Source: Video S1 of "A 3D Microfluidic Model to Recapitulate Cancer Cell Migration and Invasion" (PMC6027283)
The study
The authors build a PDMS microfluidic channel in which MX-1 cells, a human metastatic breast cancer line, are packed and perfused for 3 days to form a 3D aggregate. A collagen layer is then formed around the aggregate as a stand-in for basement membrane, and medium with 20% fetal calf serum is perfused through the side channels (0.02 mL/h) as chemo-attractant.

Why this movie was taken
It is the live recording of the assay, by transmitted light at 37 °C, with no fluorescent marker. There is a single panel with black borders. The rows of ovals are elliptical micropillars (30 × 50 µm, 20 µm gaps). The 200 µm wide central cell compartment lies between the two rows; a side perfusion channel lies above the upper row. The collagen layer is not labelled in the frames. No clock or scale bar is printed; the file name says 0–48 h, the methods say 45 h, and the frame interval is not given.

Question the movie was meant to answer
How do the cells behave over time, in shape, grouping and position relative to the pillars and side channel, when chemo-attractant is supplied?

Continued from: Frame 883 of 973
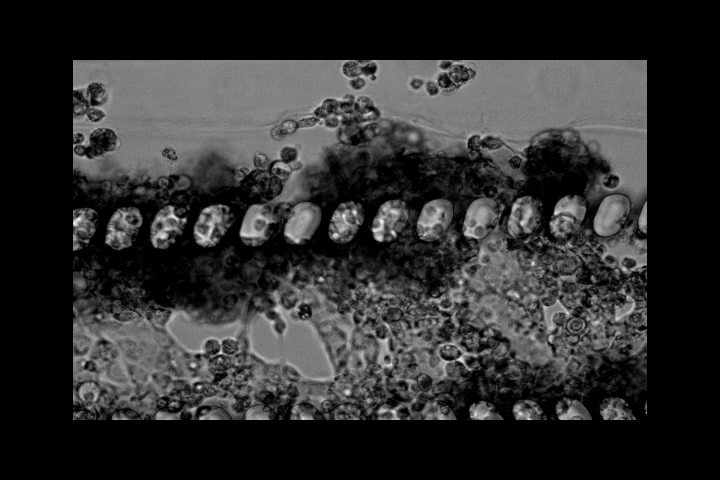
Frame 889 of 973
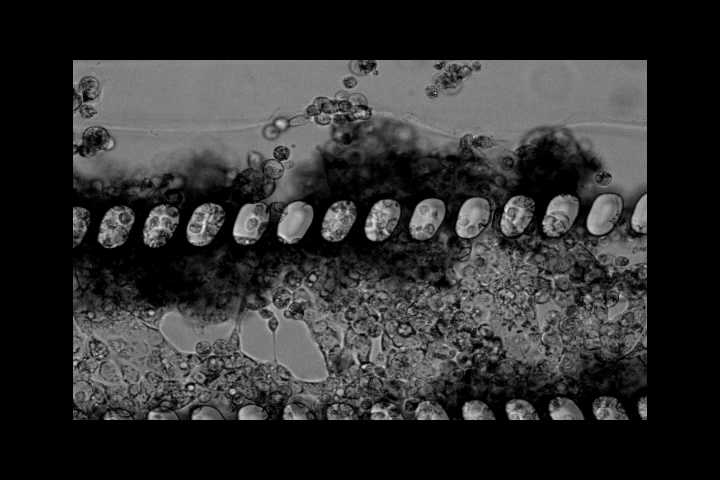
The recording is interrupted here: a blank image separates the two views and the field returns refocused and shifted sideways, so the time between them is unknown. Measured against the pillars, the compartment cells hold almost the same positions. Both holes keep nearly the same size and the round cells on their rims stay put, which suggests a short interruption but cannot show that tearing paused. The pear-shaped cell still hangs across the first opening, and with sharper focus its thread shows as a straight, continuous strand reaching the far edge. That supports a retraction fibre under tension, with enough adhesion left at its far end to hold.

The groups lying free in the side channel change most. The second detached group and the pair among the three former leaders are displaced or turned, by roughly 10–25 µm in places, while the first group, with its rear anchor, and the spindle cell keep their places. Flow or handling at the interruption would move loosely held groups in this way, so this need not mean that cells exchanged neighbours. The ragged body has gone from view, carried off or out of focus.

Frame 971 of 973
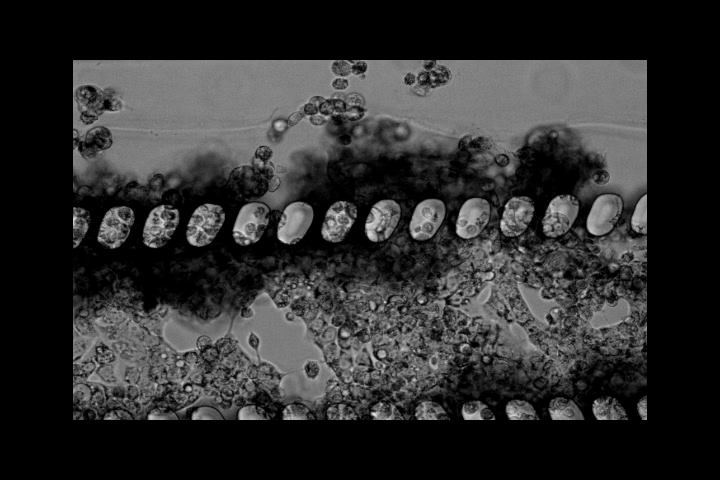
The compartment sheet fails further, with the gaps well away from the first holes widening and new ones opening beside them. In the larger hole, the pear-shaped cell loses its upper attachment shortly before mid-interval, becomes a spindle and swings toward the strip between the holes, its thread still holding the opposite rim. The hole extends upward into the sheet and later toward the lower pillars, with a round cell left near its lower edge. On the right, small angular gaps become several openings, the largest about 40–45 µm across. The smaller left hole barely changes, so adhesion fails locally, probably from contraction and weakening anchorage; cell death remains possible.

Outside, the former leaders and the second detached group swing back abruptly within the first few images, close to where they lay before the interruption. Such a shared jump looks passive. The second group then tightens and drifts only about 10 µm more. The first group keeps its rear anchor. At the left edge, more of a large cluster enters view, its origin unseen.

Near the movie's end, collective detachment with frequent recoil is clear; steady movement up a serum gradient is not.

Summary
MX-1 cells form a cohesive mass whose behaviour depends on the balance between cell-cell adhesion, grip on gel or floor, and probably actomyosin contraction. Times assume even spacing over 48 h; a blank image and a shifted, refocused view near 44 h show that the recording was interrupted for an unknown time. At 0 h, cells already lie beyond the upper pillars. For about 10 h, single cells and pairs make short, often reversed moves. Around 10 h, a spindle-shaped cell crosses the faint line, which may be the collagen edge, and a tethered cluster follows by 15 h. Joined strands then lengthen. One breaks free near 23 h and draws in its rear by 26 h; a second follows near 32 h. Outward gain is limited: the right-hand bridge retracts by 30 h, and the first detached group partly recoils near 35 h while its rear stays anchored. Meanwhile the compartment sheet spreads, despite a central gap reopening at 13–15 h, until about nine-tenths of the initially free floor in view is covered by 35 h. From about 36 h it tears, and holes multiply until the end, while the groups outside persist.

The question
The movie answers this partly. With serum supplied, cells leave the mass mainly as joined groups. Elongated strands form at the edge, break off and then shorten into rounded clusters in or beside the side channel. Single cells occasionally leave or become spindle-shaped. Frames 207–311 show the first outward moves, 413–529 the first collective detachment, and 599–671 the second. Frames 599 and 719 show retraction, and 727–971 the failing compartment sheet. Most of the mass stays near the pillars. Chemotaxis is not established: moves often reverse, and the movie shows neither the gradient nor a serum-free control. Some displacements of loose cells are probably passive: one channel pair shifts about 50 µm between neighbouring images (frames 183–185), and free groups jump together after the interruption. Invasion through collagen is also uncertain because the gel is unlabelled.

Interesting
1. Detachment is rear-led: tails move 30–40 µm while fronts advance about 10 µm or less (frames 467–529, 599–671), and in the first group most of this happens within about half an hour. Stored tension may release groups once a weak rear attachment fails. I am fairly confident of the motion, less of its cause. Cutting stalks by laser, inhibiting myosin II and imaging E-cadherin and actin would test it.

2. The faint line peaks at the breakout group and is released on one side only when groups separate (frames 311–467), so cells may pull on a shared gel edge and influence neighbours mechanically. Confidence is moderate, because the line's identity is unproven. Fluorescent collagen with embedded beads would show whether matrix strain precedes cell movement.

3. The compartment sheet tears only after it has covered nearly all the floor in view (frames 727–971), leaving threads and rounded rim cells. Contraction, weakening floor adhesion, or death from poor nutrient supply could cause this; in other epithelial sheets, stresses from collective motion alone can open holes (PMC13469578). The tearing is clear; its cause is not. Live-death dyes, a caspase reporter, myosin inhibition and varied perfusion would separate these explanations.

